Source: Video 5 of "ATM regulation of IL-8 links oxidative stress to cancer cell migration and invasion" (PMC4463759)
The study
The authors use siRNA and drugs in highly metastatic human breast cancer cell lines, which carry a mutant form of p53, and test how ATM, mutant p53 and oxidative stress bear on cell migration and invasion.

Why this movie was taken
It follows individual MDA-MB-231 cells treated with siRNA against mutant p53, so that movement can be measured separately from proliferation. Companion movies show control siRNA (Video 3) and ATM siRNA (Video 4). Single panel, grey image that looks like transmitted light; no fluorescent marker is described. The coloured dots and lines (green and red here) are not a stain: they are manual ImageJ tracks, one colour per cell, marking each cell's position and path. Images were taken every 15 min for 6 h (25 frames) on an Olympus FV1000 confocal microscope. No clock or scale bar is visible in the frames supplied.

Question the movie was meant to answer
How do individual cells depleted of mutant p53 move over 6 h, in speed and path length, compared with control cells?

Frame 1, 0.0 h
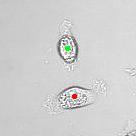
These are MDA-MB-231 cells, a mesenchymal human breast cancer line that migrates as single cells. From other work, such cells crawl by pushing out actin-driven lamellipodia, gripping the substrate through integrin adhesions, and using myosin contraction to pull the body forward and release the rear. Net travel requires one end to dominate as the front. The line carries p53 R280K; in other studies mutant p53 promotes motility, partly by blocking p63 and increasing integrin and growth factor receptor recycling. Here siRNA targets that mutant p53, and the tracks will show how far and how fast individual cells move without it. The image itself cannot show how completely the protein was lost.

At the start, the two tracked cells are attached but separate, with open substrate around them, so contact with neighbours should not restrict them yet. The upper cell has a compact, oval, refractile body, which suggests it is thick and only partly spread, with a thin ruffled sheet at one end and a smaller protrusion at the other. The lower cell is flatter and more spread, with a granular body and thin, textured lamellae at opposite ends. Both cells therefore have protrusions at two poles, and a single frame cannot say which end, if either, will lead.

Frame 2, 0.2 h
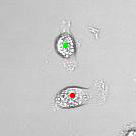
Both cells are remodelling their two ends without yet committing to a front. In the lower cell, the lamella at one pole has largely drawn in, while the opposite one still reaches about as far out and now forms a broad, thin sheet. Rac-driven actin assembly is probably holding that sheet while adhesions at the other end let go, an early step in breaking symmetry. Yet its body shifted slightly toward the shrinking end, so the body may have been pulled over that lamella, and the leading end is still unsettled.

The upper cell's body is a little shorter and rounder and has moved away from the lower cell by roughly a seventh of its length. Its far sheet has narrowed to thin prongs, while the protrusion facing its neighbour has grown, so the two ends are probably still competing. Both cell outlines moved with their tracking marks while a speck beside the upper cell stayed put, so these small steps are real movement and not only tracking error. One 15-min step still cannot show an effect of mutant p53 loss.

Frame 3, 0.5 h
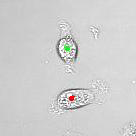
Both cells are still bipolar, with protrusions rebuilding at ends that had looked weaker. In the lower cell, a ruffled lamella has regrown at the pole where it had drawn in, while the opposite lamella persists and spreads wider. The earlier retraction was therefore a fluctuation and not, as I suggested, an early step in breaking symmetry. With both ends extended, its body has become slightly longer and slimmer, probably because adhesions at each pole share the myosin-generated tension, and it gains little ground along its own axis.

The upper cell has reversed: its body has moved back toward its neighbour, into the protrusion on that side, whose tip has advanced less than the body. Meanwhile its far-side prongs have been replaced by a rounded, ruffled sheet. Nearby debris stayed put, so stage drift is unlikely to explain the shift. Such back-and-forth motion adds path length without net travel, but only comparison with control cells could link it to mutant p53 loss.

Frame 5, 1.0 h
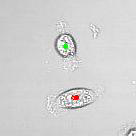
Both tracked cells keep cycling between their two ends, so they spend protrusive effort with little net travel. The lower cell's trailing lamella thinned as its body edged toward the broad opposite sheet. By 1 h that sheet had largely drawn in and a wide ruffled lamella had regrown behind. The body probably ran partly over its own lamella, and Rac-driven actin assembly then picked up at the other pole before the step could be repeated. The resulting gain is under a tenth of its length.

The upper cell has reversed again: its body pulled back from its neighbour, mostly in the first 15 min, even though its protrusion on that side fanned wider. Its far sheet thinned to prongs and then ruffled again. Lamella size therefore does not predict direction here; adhesion and traction probably matter too.

At the field edge, an untracked cell's rounded body has returned to view. It was visible at 0.2 h, only its lamella showed at 0.5 and 0.8 h, and the body reappeared at 1.0 h as that lamella shrank. It too is shifting back and forth, so this is not yet a front-led advance. These cells alone cannot show a mutant p53 effect.

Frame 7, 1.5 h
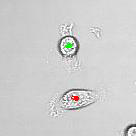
The upper cell has rounded up while staying gripped at both poles, so its protrusions do not turn into a crawl along its axis. Its far sheet withdrew almost completely by 1.2 h as the oval body became round, then a ruffled sheet regrew there by 1.5 h, while the protrusion facing its neighbour persisted and narrowed. Cortical myosin tension probably outweighed adhesion and thickened the body. Mitotic rounding is possible, but renewed ruffling argues against it for now. The body shifted slightly sideways only in the last 15 min.

The lower cell fanned out a broad sheet at its tapered end, then lost most of it within 15 min. Its opposite end drew in and became blunter, giving a teardrop shape, yet its tracked point hardly moved. The cell is thus reshaping more than travelling, probably because new adhesions failed to stabilise the sheet.

The untracked cell advanced until 1.2 h, when bright, rounded knobs that may be blebs stood out along its edge. It then stalled and drew back slightly as the knobs disappeared, so its protrusions look short-lived too.

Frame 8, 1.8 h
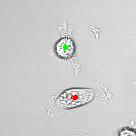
The upper cell keeps extending at both poles while its rounded body moves across that axis, so protrusion and body movement remain poorly coupled. Its protrusion toward the neighbour has lengthened and narrowed to a pointed tip, and its far sheet has become spiky. Yet the body slid mainly sideways, by roughly a sixth of its diameter, probably because adhesions on one flank released or gripped unequally. The advancing tip is more than a passive retraction fibre, which further weakens mitotic rounding, although the body is still compact.

The lower cell has regrown a broad ruffled lamella at its tapered end while the opposite lamella persists and reaches slightly farther. Its blunt end has extended again, turning the teardrop into a lens, but its tracked point has barely moved. Opposing traction probably cancels out.

The untracked cell's body has advanced again, showing that its stall was temporary. Nearby debris stayed put, so drift does not explain these differing movements.

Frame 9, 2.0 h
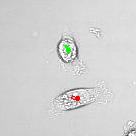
The upper cell has briefly coupled its shape to its movement: its far sheet collapsed to a short cap while its body lengthened and moved toward its neighbour. The protrusion on that side changed from a pointed process into a broad, ruffled fan, but its tip barely advanced. Probably adhesions at the far end let go, so myosin tension drew the body toward the end that still held. The step is only about a tenth of a body length, and this cell has reversed before. Loss of the round shape makes mitotic rounding unlikely.

The lower cell has become longer and slimmer, its granular body spreading into the broadened lamella at its tapered end. Its tracked point edged that way, but the opposite lamella still holds, so opposing traction probably still limits travel.

The untracked cell's body withdrew toward the field edge even as its ruffled lamella widened, so its advance was not sustained.

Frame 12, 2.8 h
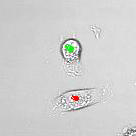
The upper cell has gone from two competing ends to a single dominant one, though this front has not yet carried it forward. By 2.2 h its far sheet had regrown and the protrusion facing its neighbour had nearly faded, so the coupling seen at 2.0 h did not last. At 2.5 h the body stepped toward the neighbour behind a sharply ruffled edge. By 2.8 h the far sheet was almost gone, and granular cytoplasm was spreading into a broad neighbour-facing lamella. Actin assembly has probably shifted to this end while myosin tension keeps the rear rounded. Yet the body had already given up its 2.5 h step, the tip is no farther out than at 2.0 h, and the small net shift is mostly sideways.

The lower cell remains stalled. Its tapered-end lamella vanished by 2.2 h, regrew by 2.5 h and then thinned, while the opposite lamella reached out and drew back. Its anchored body barely moved, consistent with short-lived adhesions.

The untracked cell's body shifted along the field edge and stayed only partly in view, with no clear advance or retreat.

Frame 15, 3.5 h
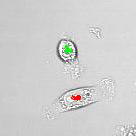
The upper cell has lost the single front I described at 2.8 h and gone back to competing ends, so that polarity was transient. By 3.0 h its far sheet had regrown and the lamella facing its neighbour had shrunk to a thin fan, even as the body edged toward the neighbour. By 3.2 h the body had moved back and that lamella had recovered. The far sheet then faded by 3.5 h, yet the body slid mainly sideways. Actin assembly is probably switching between poles faster than adhesions can mature enough to pull the body along.

The lower cell is stretching, not travelling. Its thinned lamella has become a broad, ruffled fan, and the opposite one reached out, drew back and reached out again. Both now extend beyond their 2.8 h positions while the tracked body stays almost in place, probably because opposing traction balances.

The untracked cell's rounded body came briefly back into view at 3.2 h, then withdrew again behind its broad lamella.

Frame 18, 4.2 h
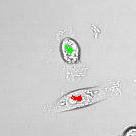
The upper cell completed a crawling step but could not hold it. By 3.8 h its far sheet had regrown and its body tapered toward the neighbour. By 4.0 h the body had pushed over much of the lamella on that side, then slid back within 15 min as that lamella re-spread into a broad fan. Myosin tension probably pulled the body onto front adhesions too weak to keep it there, while the far end stayed attached. What remains is a small sideways shift.

The lower cell shows more consistent asymmetry: the lamella tip at its tapered end advanced at every step while narrowing. The opposite lamella stayed broad until 4.0 h, then thinned to a faint fringe without its tip drawing in. The cell is longer and slimmer and its tracked point barely moved, so the rear has probably not released.

The untracked cell's rounded body moved back into view as its lamella shrank, again uncoupling body movement from lamella size.

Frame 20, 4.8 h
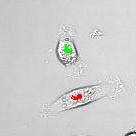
The upper cell still cannot settle on one front. At 4.5 h its far sheet ruffled strongly and the body stretched both into that sheet and toward the neighbour, while the lamella facing the neighbour thinned. By 4.8 h the far sheet was less ruffled but still attached, and the body had slid sideways by about a fifth of its width. The neighbour-facing lamella now lies off to the opposite side from that slide. Adhesions on one flank probably let go, so myosin tension swung the body sideways between two poles that still held.

The lower cell lost part of the asymmetry I described at 4.2 h. Its narrow front lamella reached out and bent toward the upper cell, then re-spread into a broad fan with no further advance. Meanwhile the faint opposite fringe regained texture and tapered into a thin sheet. The tracked point shifted slightly and came most of the way back, so both poles probably still pull against each other.

The untracked cell withdrew toward the field edge by 4.5 h, with little further change.

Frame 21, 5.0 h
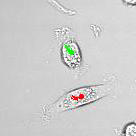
The upper cell's sideways slide has reversed: its body swung back by about a fifth of its width, toward the side where the neighbour-facing lamella lay at 4.8 h, and edged toward the neighbour. That lamella has shrunk to a faint fringe, while the ruffled far sheet now reaches out to the opposite side from the slide. Myosin tension probably pulled the body onto the still-gripping lamella while the far end held, adding path length but little net travel.

The lower cell's tapered-end lamella has thinned and drawn back, while its opposite sheet has broadened sideways with little advance. Its tracked point moved only slightly toward the shrinking end, so lamella size still does not predict direction.

The untracked cell's rounded body has advanced into view behind a small ruffled lamella, and another rounded cell appears at a different edge. A thin, bright strand nearby has appeared too; it could be another cell's process or drifting debris.

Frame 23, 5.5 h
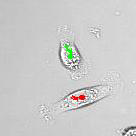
The upper cell has taken a short step toward its neighbour without releasing its far end. Its body moved toward the neighbour by 5.2 h, when the neighbour-facing lamella was only two thin prongs. By 5.5 h these had filled into a broad, ruffled fan whose tip is little farther out than the earlier faint fringe. The far sheet became smoother and narrower, and the body now tapers into it. Myosin tension is probably stretching the body between a still-gripping rear and a rebuilt front. A narrow gap separates the cells, so no contact is resolved that would explain the stalling, though fibres too thin to see could bridge it.

The lower cell's poles swapped strength: by 5.2 h its tapered-end lamella had thinned while the opposite sheet filled out, then the first regrew broadly as the second thinned behind its ruffled edge. The tracked point shifted slightly and returned, adding path length without travel.

The untracked cell withdrew, then returned. The bright strand and the second rounded cell both left view within 15 min. This favours drifting debris for the strand, though rapid retraction remains possible.

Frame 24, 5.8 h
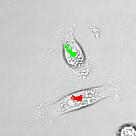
The upper cell has given up part of its latest step: its body slid sideways by a little over a fifth of its width, its largest sideways step so far, and edged back from its neighbour. The slide went toward the flank where the neighbour-facing fan already extended, and that fan also shifted, ruffling strongly on the same side without reaching farther out. Meanwhile the far sheet faded to a faint, narrow attachment. Myosin tension probably swung the body between two poles that still grip.

The lower cell stretched again. Its tapered-end lamella thinned behind a ruffled rim while the opposite sheet reached farther out, and granular cytoplasm spread toward that sheet. Its tracked point moved only slightly that way, so opposing traction probably still balances.

The untracked cell's rounded body moved farther into view as its small lamella largely disappeared.

After nearly 6 h, each tracked cell's drawn path still fits within its own body, so repeated remodelling has produced little net travel. Attributing that to mutant p53 loss still requires the control tracks.

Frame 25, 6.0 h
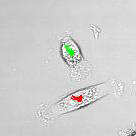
The upper cell has largely let go at its far end, yet this did not carry it toward its neighbour. The faint far attachment shrank to a fringe and that end of the body became blunt, while granular cytoplasm opened into a broad, ruffled neighbour-facing fan whose tip barely advanced. The body slid back sideways by about an eighth of its width, undoing more than half of the 5.8 h slide. The fan probably lacks adhesions firm enough to turn rear release into forward pull.

The lower cell remains stretched. Its tapered-end lamella reached slightly farther and its opposite sheet broadened, while its body slimmed and its tracked point hardly moved, as expected if opposing traction balances.

The untracked cell's rounded body withdrew as a ruffled lamella reappeared.

Over 6 h, both tracked cells stayed protrusive but made little net travel. Their machinery for extending is active; durable polarity or adhesion is probably limiting. The two control siRNA cells in the companion movie moved much farther, at times by more than a body diameter in 15 min, so low travel here fits reduced motility. Two cells per condition cannot tie it firmly to mutant p53 loss.

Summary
MDA-MB-231 cells crawl by coupling actin-driven protrusion to adhesion, myosin contraction and rear release. Here, the two tracked cells kept protruding without turning this into sustained travel. At 0 h both had lamellae at opposite poles. The upper cell rounded by 1.5 h while ruffling at both ends, formed a single neighbour-facing front by 2.8 h, and lost it by 3.5 h. Its body kept swinging sideways and stepping back and forth, by up to about a fifth of its width in 15 min. Around 6.0 h its far attachment dwindled and a broad fan opened toward the neighbour, with little forward movement. The lower cell kept rebuilding both lamellae around a nearly stationary body. It went from a short teardrop at 1.5 h to a long, slim spindle at 6.0 h, with its end-to-end span up by a quarter to a third since 0 h. Actin assembly was therefore probably active. Opposing adhesions and unstable polarity probably limited travel, but neither was measured directly.

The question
This movie answers it partly. Over 6 h, both cells treated with mutant p53 siRNA moved slowly, in short, reversing steps. The frames at 0.0, 2.8 and 6.0 h show this best: each final drawn path lies within its cell's body, and net displacement is roughly a fifth of a body length or less. Path length is many times net travel, though manual tracking error inflates paths this short. Without a scale bar I cannot give speeds in micrometres. The control siRNA movie (Video 3), whose rounded cells are about the same size in the image, looks very different. Before the control cells overlap at 3.5 h, their average 15-min step is roughly two to three times longer, and one cell moves about one and a half body diameters between 1.5 and 1.8 h and then returns. By 6 h the control tracks have exchanged places, although identities are uncertain while the cells overlap. So mutant p53 siRNA goes with lower motility in this pair of movies. This does not prove cause: each has two cells, knockdown is not shown, and the control cells touch each other while no contact is resolved here.

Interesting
1. The lower cell lengthened without travelling (1.5 to 6.0 h). Its rear may fail to release, leaving balanced traction. In contrast, a stretched control cell becomes compact within 15 min (2.0 to 2.2 h in Video 3), and a stretched ATM siRNA cell is compact again by 5.5 h in Video 4. I am confident of the elongation, moderately of the cause. Traction force microscopy with labelled paxillin, or cutting one pole with a laser, would test this.

2. The upper cell's lamella size did not predict its body movement, which was often sideways. Adhesions on one flank may detach while both poles hold. I am fairly confident of the uncoupling but not of the mechanism, since 15-min steps miss fast events. TIRF imaging of actin and adhesions every few seconds, with and without mild myosin inhibition, would help.

3. Two cells given the same treatment differed: one stayed compact and the other spread thin. The ATM siRNA movie also pairs a compact cell with one that stretches, so this contrast need not come from mutant p53 loss. It could reflect unequal knockdown, cell-cycle stage or adhesion strength, but two cells make any cause speculative. Staining the tracked cells for p53 afterwards, alongside a cell-cycle reporter and more control cells, would separate these.

